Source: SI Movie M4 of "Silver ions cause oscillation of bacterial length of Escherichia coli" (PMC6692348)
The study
The authors expose live Escherichia coli to silver ions (Ag+), which are antimicrobial, and use time-lapse microscopy to follow the shape and length of individual bacteria over many hours. Untreated bacteria are filmed as controls.

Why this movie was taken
It is a crop of one bacterium from a larger field, made so that its length could be measured over time. The strain is K12 Δhns carrying a plasmid for H-NS fused to mEos3.2, but the imaging is phase contrast, so no fluorescence is shown; the cell appears dark on a grey background. Ag+ (60 µM, as AgNO3) was added to the growing culture, and the cells were then placed on an agarose pad of growth medium with 60 µM Ag+, at room temperature under autofocus. Single panel. Frames were acquired every 8 s, in experiments of about 12 h; the file seems to contain repeated frames, so the time per displayed frame is unsure. Original pixel size 160 nm; the length of the black scale bar is not stated in the text available. No clock is printed.

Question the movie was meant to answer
What happens, if anything, to the length of a single bacterium over time in the presence of silver ions?

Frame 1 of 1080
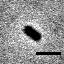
A single *E. coli* cell keeps its rod shape by balancing two things: turgor from its crowded cytoplasm pushes outward, and a peptidoglycan wall, bound between the inner and outer membranes, resists. A growing rod inserts new wall along its sides under MreB guidance, lengthens at nearly constant width, then constricts at midcell with FtsZ and divides. Silver can strike several parts of this system. In other work, Ag+ binds thiols in respiratory and metabolic enzymes, makes the membranes leaky, collapses the proton motive force and disturbs DNA and its packaging proteins. Cell length therefore reports on both growth and osmotic integrity: it could rise, stall, or fall if the cell loses water and solutes. This strain lacks chromosomal H-NS, with the plasmid supplying a tagged copy, so its baseline growth may differ from wild type.

Silver is already present, so this is an early treated state, not an untreated one. The cell is still a compact, straight rod, about twice as long as wide, with rounded ends and no resolvable midcell constriction, so it is probably not late in division. Its body is uniformly phase-dark, which suggests that it retains dense cytoplasm and has not lysed, although the saturated contrast would hide internal changes such as plasmolysis or nucleoid condensation. One frame cannot show whether it is growing.

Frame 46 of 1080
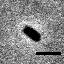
The cell is holding its size: it neither lengthens nor shortens beyond the flicker of its outline, staying about 3.1 µm long and 1.4 µm wide, and it shows no constriction at midcell. It stays uniformly phase-dark, so there is no sign of lysis or of a massive loss of cytoplasm. The envelope has therefore not failed outright in silver, though slow leakage or a falling proton motive force could go unseen here.

The steady length already speaks against normal growth. The wider field this cell was cropped from carries a clock, which puts this frame about 30 minutes after the first. In another field of the same study, probably the untreated one, microcolonies double in area about every two hours, so a rod growing at that rate should have gained nearly a fifth of its length by now. Impaired respiration or wall synthesis would explain the stall, but so would a lag after transfer to the pad. The small raggedness at the poles comes and goes, so it is noise rather than blebbing.

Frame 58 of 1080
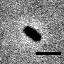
The cell is still holding its rod shape, with no change in length that exceeds the flicker of its outline. It stays uniformly phase-dark, so the envelope continues to retain dense cytoplasm in silver, and there is no sign of lysis or bulging.

The flanks look slightly pinched in the latest view, but the shallow dents shift along the sides from moment to moment and are about the size of the noise. They do not show that FtsZ-driven constriction has begun, nor that the cell is thinning through loss of turgor. A real septum would deepen at one fixed site, whereas a fall in turgor should bring a lasting decrease in width, length or both.

Only about eight minutes have passed since the last note, in which even a growing cell would add only about 5%. This interval alone cannot separate slow growth from arrest, but it extends a run of nearly 40 minutes without elongation.

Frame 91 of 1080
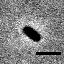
The cell is still not growing at anything like a normal rate in silver. Its length and width each rise by only about 2% across the interval, close to the limit of what the outline can show, and it remains a uniformly phase-dark rod, so the wall is intact and most of the dense cytoplasm is still inside. The shallow pinch seen earlier on the flanks has not deepened at a fixed site, and the sides now look smooth. That supports reading it as noise rather than the start of FtsZ constriction.

About an hour has now passed. A rod doubling every two hours would have lengthened by some 40%, and this one has clearly not. Silver-impaired energy supply or wall synthesis is a likely cause, though growth lag on the pad could look the same. If the slight rise in both dimensions is real, it would look more like swelling than growth, because E. coli normally elongates at nearly constant width.

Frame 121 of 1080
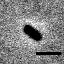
The cell is enlarging: within about 20 minutes its outline lengthens by roughly 5%, from about 3.1 to 3.3 µm, and broadens slightly as well. The longer shape holds for several successive views, with both poles moving outward, so it is more than outline flicker. A focus change across the field is an unlikely cause, because neighbouring cells filmed at the same time do not lengthen with it.

What the gain means is less clear. Side-wall synthesis lengthens E. coli at nearly constant width, whereas an inflow of water stretches the wall in both directions. The accompanying increase in width therefore favours swelling, perhaps because silver-disturbed membranes let ions and water in, or because the cell is accumulating osmolytes. Slow growth on top of this cannot be excluded. The rod is still uniformly phase-dark with no lasting constriction, so it shows no sign of lysis or division.

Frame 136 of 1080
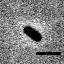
The cell gives back part of its recent gain: over about 10 minutes it shortens by roughly 3 to 4%, to about 3.2 µm, and its width eases slightly too. It remains a little larger than at the start.

This reversal helps to separate the two explanations. Newly inserted peptidoglycan would stay in the wall, so length added by growth should not disappear within minutes. Elastic stretch can disappear that fast when water and solutes leave. The enlargement was therefore probably mostly swelling, with turgor or volume fluctuating under silver rather than the rod elongating. The change is small enough that outline noise may contribute.

The rod stays uniformly phase-dark and no indentation deepens at midcell, so there is no large loss of cytoplasm and division has not visibly begun.

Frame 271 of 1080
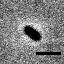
The cell slowly enlarges and then suddenly contracts, the clearest event so far. Over the first hour or so its outline lengthens again, to about 3.3 µm, with width near 1.5 µm. Then, about 2.6 hours into the film, it shortens to about 2.9 µm within roughly five minutes. Both poles draw inward and the rod narrows by about 4%, so the apparent volume falls by around a fifth. It then stays short for the rest of the interval, regaining only a little.

So fast a loss in both dimensions is what an elastic wall does when turgor drops. In other work, removing turgor by osmotic shock shortens E. coli walls by close to 10% (PMC8418109), a similar amount. Here the trigger is probably a sudden release of ions and water, either through a silver-damaged membrane or through mechanosensitive channels, which in E. coli open when the membrane is stretched (PMC9322971). Neither is visible in this film.

A field-wide focus jump does not explain it, because neighbouring cells do not shrink at that moment, and a pole tilting off the pad would not narrow the rod. The cell stays phase-dark without a bulge or septum, so it has neither lysed nor divided. It shows no net growth in three hours.

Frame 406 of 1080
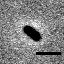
The cell is slowly re-expanding after its sudden contraction. Over about 90 minutes its length climbs gradually from roughly 3.0 to 3.15 µm and its width rises by a few percent, so it recovers about half of what it lost. The rod stays phase-dark and smooth-sided, with no septum or bulge.

The slow pace contrasts with the abrupt loss, and the recovery in width as well as length suggests that existing wall is being stretched again rather than new side wall being added. A cell recovering turgor would take up or make osmolytes and draw water back in; in other work, E. coli regains volume over tens of minutes after osmotic shock (PMC3325977). Recovery of that kind needs a membrane that still holds solutes, at least partly. Alternatively, a leaky cell with failing ion gradients could swell passively, so recovery does not prove that metabolism is intact.

About 4.5 hours have passed and the rod is still about as long as at the start, although cells growing with a two-hour doubling time would have divided twice. Growth is effectively arrested.

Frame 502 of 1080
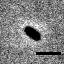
The cell repeats the same cycle: it keeps enlarging to about 3.3 µm long and 1.5 µm wide, then contracts abruptly. About 5.1 hours into the film it shortens to about 2.9 µm within some eight minutes. Both poles draw in and the rod narrows by about 5%, so the apparent volume again falls by around a fifth. It then stays short.

This loss begins at almost the same size as the first and ends at almost the same size. That pattern suggests a threshold: the cell swells slowly until the membrane or wall is stretched far enough to open a leak, loses solutes and water quickly, then reseals. Mechanosensitive channels behave as such valves in osmotic shock, and a silver-weakened membrane that tears and reseals would look similar. This is a guess from two events; the film reports shape, not ions or turgor.

Neighbouring cells do not shrink with it, so a field-wide focus jump is unlikely. The rod stays phase-dark and unbulged, so the loss is partial rather than lysis, and the slight waist seen in passing has smoothed out, so it was not a septum.

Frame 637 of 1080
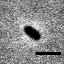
The cell mostly stays in its contracted state, near 2.9 µm long. About 6.6 hours in it briefly enlarges to about 3.1 µm and widens, then within roughly 15 minutes returns to its short length. It also becomes slimmer than before, and this holds over several views at the end of the interval, so it is not a single flicker.

The brief gain and loss again involve both dimensions and reverse within minutes, which fits a change in stretch of the existing wall and not growth. Unlike after the first contraction, the cell does not steadily recover, so its ability to rebuild turgor may have weakened, or it may be leaking about as fast as it takes up solutes. The further slimming would fit slightly lower turgor, though it is close to the limit of the outline.

The cell remains phase-dark and unbulged, so it has not visibly lysed, and a flank dent that appeared once and smoothed out was not a septum. After about seven hours without net elongation, growth arrest is the best reading.

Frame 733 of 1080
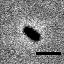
The cell holds its contracted length of about 2.9 µm for most of the interval, then begins to enlarge again. From about 8 hours into the film it lengthens to about 3.0 µm by the latest view, and the slimming seen in the last note has gone, with the rod back to its usual width and then slightly broader.

The contracted state therefore lasted almost three hours this time, apart from one brief swelling, much longer than after the first contraction. A cell that could neither regain solutes nor leak further would sit at such a plateau. The new rise in length and width together suggests that water is returning and stretching the wall, either because osmolytes have built up again or because ions are leaking in. Side-wall growth would lengthen the rod without broadening it.

The body stays phase-dark with no bulge, so the cell has not visibly lysed, but this does not show that it is alive. The ragged flanks change between views and mark no septum.

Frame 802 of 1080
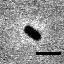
The cell completes its slow re-expansion and then starts to contract again. It reaches about 3.1 µm soon after the last note and stays near that size, with width near 1.5 µm, for most of the interval. In the last few minutes it becomes shorter and clearly slimmer, falling towards 3.0 µm in length and below 1.4 µm at its narrowest.

The expansion lasted about 40 minutes before this reversal, so the cell was not locked in its contracted state. Loss of length and width together again points to falling turgor and elastic recoil of the wall, starting this time from a smaller peak. If a stretch-triggered leak causes these losses, its threshold is not fixed; membrane damage that opens and reseals irregularly would fit as well.

The background brightens in the latest views, which could exaggerate the slimming, so its exact size is uncertain. The body remains phase-dark, with no septum and no bulge. Nearly nine hours have passed without net elongation, which favours growth arrest.

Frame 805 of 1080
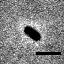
The cell stays in the smaller state it has just entered. Only about two minutes separate this frame from the last, and the rod shows no further change in length that exceeds its flicker; its width is slightly greater than at its slimmest. The background has returned to its usual level, yet the cell remains short. The shortening is therefore not just the passing brightening of the field, although the extreme slimness may have been.

The flattened, slightly notched pole is new in the latest view and about the size of earlier raggedness, so it does not show a bleb or local wall failure. The body stays phase-dark, with no septum and no sign of lysis, so any loss of water and solutes is partial.

Each exposure appears to be shown twice, so this interval holds only two or three separate looks at the cell. It is too short to show whether the contraction is still under way.

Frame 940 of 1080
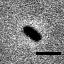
The cell re-expands to nearly its starting size or slightly more. The contracted state lasts only about another ten minutes; the rod then returns to about 3.1 µm within some ten minutes, holds there for half an hour, and rises to about 3.2 µm roughly 9.9 hours into the film, where it stays. Its width recovers with its length, to about 1.5 µm.

The gain comes in steps and broadens the rod, whereas side-wall growth would add length steadily at nearly constant width. Renewed stretch of the existing wall as water returns is the better reading. This recovery is faster than the earlier ones, so the membrane must have become tight enough again to hold the solutes that draw water in, or the cell is now swelling passively because its ion pumps are failing. The shape cannot distinguish these.

The rod stays phase-dark, and the changing flank and pole irregularities mark neither a septum nor a bleb. The envelope still retains dense cytoplasm, without showing that the cell is metabolically active.

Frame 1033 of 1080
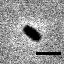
The cell holds its re-expanded size: over about an hour its length stays near 3.2 µm and its width near 1.5 µm, with only small flicker and no trend. It neither grows further nor contracts.

The earlier expansions to about 3.3 µm each ended in a sudden loss, but this one has settled slightly below that size. One possibility is that uptake and leakage of solutes now balance before the wall is stretched far enough to trigger another release. Another is that the cell has come to a passive equilibrium with the pad. Continuing side-wall synthesis would have kept adding length, and it is not visible.

The phase-dark rod still retains dense contents. The notched pole changes shape between views and is smooth-sided again in the latest one, so it marks no bleb, and no septum has formed. About 11.5 hours have passed without net elongation, which favours growth arrest, probably through silver-impaired energy supply or biosynthesis. Neither the length nor its steadiness shows whether the cell is dead or merely inhibited.

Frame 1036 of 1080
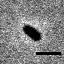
The cell did not visibly change: it stays a phase-dark rod in silver at its re-expanded size, with no net gain or loss of length. Its width dips slightly and its poles switch from blunt to more tapered across three views, but these differences are no larger than the usual outline flicker. Wall remodelling by peptidoglycan synthases and hydrolases would not be expected to reshape both poles back and forth within about two minutes, so the changes say nothing about growth or local wall failure.

The background grain and brightness differ between these views, so they are separate exposures under changing illumination. They show how much the outline can vary from one look to the next, which is why only changes that persist over many views and involve both poles count as real swelling or contraction. The envelope still holds dense contents, with no septum or bulge.

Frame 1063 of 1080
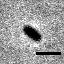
The cell still neither grows nor shrinks in silver: its length stays near 3.2 µm for another 18 minutes with no trend, so any side-wall synthesis remains too slow to detect. The rod keeps its shape and most of its dense cytoplasm, with no septum, bulge or lysis.

The latest view shows a slightly slimmer rod with small pale specks just inside both poles. Plasmolysis could produce pale polar gaps, because a cell that loses water can pull its inner membrane away from the wall there. However, the specks are grain-sized, appear clearly only in this view, and coincide with a brightening of the whole field that the neighbouring cells share, so a change in illumination is the likelier cause. They would have to persist and enlarge to indicate retraction of the cytoplasm.

Nearly 12 hours without net elongation fits growth arrest. The cell's size has not been static, since it swelled and contracted repeatedly before settling here. Shape alone cannot show whether Ag+ has killed the cell or only inhibited it.

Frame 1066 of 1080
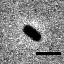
The cell did not visibly change: it keeps its short rod form in silver, with length and width within the usual flicker and no sign of growth or further shrinkage. The pale specks just inside both poles are gone, and the cell is again uniformly phase-dark from pole to pole with smooth, rounded ends. Plasmolysis would leave the inner membrane pulled away from the wall until the cytoplasm regained water, so disappearance at both poles within three frames argues that the specks came from illumination or focus rather than retraction of the cytoplasm.

The envelope therefore still encloses dense contents, with no septum, bulge or lysis. The slimmer look of the last view has also eased, so it adds nothing to the case for lost turgor. The interval is too short to bear on whether growth is arrested or merely very slow.

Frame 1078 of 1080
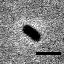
The cell ends the movie as a phase-dark rod about 3.2 µm long and 1.5 µm wide, neither elongating nor contracting, and close to its starting length. Its length and width stay within the usual flicker. The pole that now looks flattened and angular was rounded a few views earlier, so it does not show a bleb or local wall failure. The pale polar specks have not returned, which further weakens plasmolysis as their cause.

With no septum and no accumulated side wall after nearly 12 hours, the cell has made no visible progress through its growth and division cycle. Growth arrest is the likeliest reading, probably because Ag+ has impaired energy supply or biosynthesis. A very long lag remains possible: in other work, some E. coli cultures in low micromolar silver resumed growth only after 9 or 17 hours (PMC4699211).

The arrested cell was not inert. It slowly swelled and abruptly contracted, then settled near its original size, so its water and solute balance kept changing long after growth had stopped. This film has no untreated cell, so it cannot by itself attribute either behaviour to silver.

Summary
An *E. coli* rod keeps its shape through turgor pressing on a peptidoglycan wall. It lengthens by inserting new side wall, which needs energy and precursors, then divides at an FtsZ septum. In other work, Ag+ binds protein thiols, alters membranes and uncouples respiration from ATP synthesis (PMC4699211), so it could stop growth, drain turgor or lyse the cell.

This cell, already in silver at frame 1, did not grow or divide in about 12 hours, but its size did not stay still. The clock on its parent field gives about 40 s per displayed frame. The outline, about 3.1 µm long at first, swelled to 3.3 µm over two hours, then contracted to 2.9 µm within about five minutes at 2.6 hours (frames 231 to 239). It slowly re-expanded to 3.3 µm and contracted again at 5.1 hours (frames 455 to 467). It stayed near 2.9 µm, apart from a brief swelling, until about 8 hours, rose to 3.1 µm, dipped briefly at 8.9 hours, and recovered to about 3.2 µm by 9.9 hours, where it stayed. Width rose and fell with length. No septum, bulge or lysis appeared.

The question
In silver this bacterium's length fluctuated by about 12% with no net growth. Compare frames 205 and 245 for the first contraction, 447 and 475 for the second, and 1 and 1078 for the similar start and end. Each large contraction removed around a fifth of the apparent volume. Neighbouring cells did not change at the same moments, which argues against field-wide focus drift; the loss of width argues against a tilting pole. A local focus change of this one cell is not fully excluded, and absolute sizes are blurred outlines.

Enlargement that broadens the rod and reverses within minutes is better explained by stretch of the existing wall than by growth. In another field of the study, probably untreated, colonies doubled in about two hours, while in this cell's own field none of the isolated cells I followed divided. The movie itself has no untreated cell, so it cannot attribute the behaviour to silver.

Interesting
1. The cell swells slowly and contracts fast, twice from almost the same size to almost the same size. A stretch-triggered leak, through mechanosensitive channels or a silver-weakened membrane that tears and reseals, would do this. I am fairly confident of the sizes, but not of the mechanism. Filming cells lacking MscL and MscS in silver, with a membrane-potential dye, would test it.

2. The cell can re-expand after each loss. It may rebuild osmolytes, which would mean that it still has energy, or it may swell passively as ion gradients fail. My confidence is low. An ATP sensor and propidium iodide, followed by silver washout, would separate a live, inhibited cell from a dead one.

3. The contractions belong to this cell and not to its neighbours at the same time. Each cell may leak on its own schedule, perhaps because silver damage is random and local. In the same field some cells shrink and turn pale, a possible later outcome when the leak fails to reseal. This is speculative. Tracking length and phase density in many cells, with untreated cells as controls, would show whether swelling and contraction precede paling.

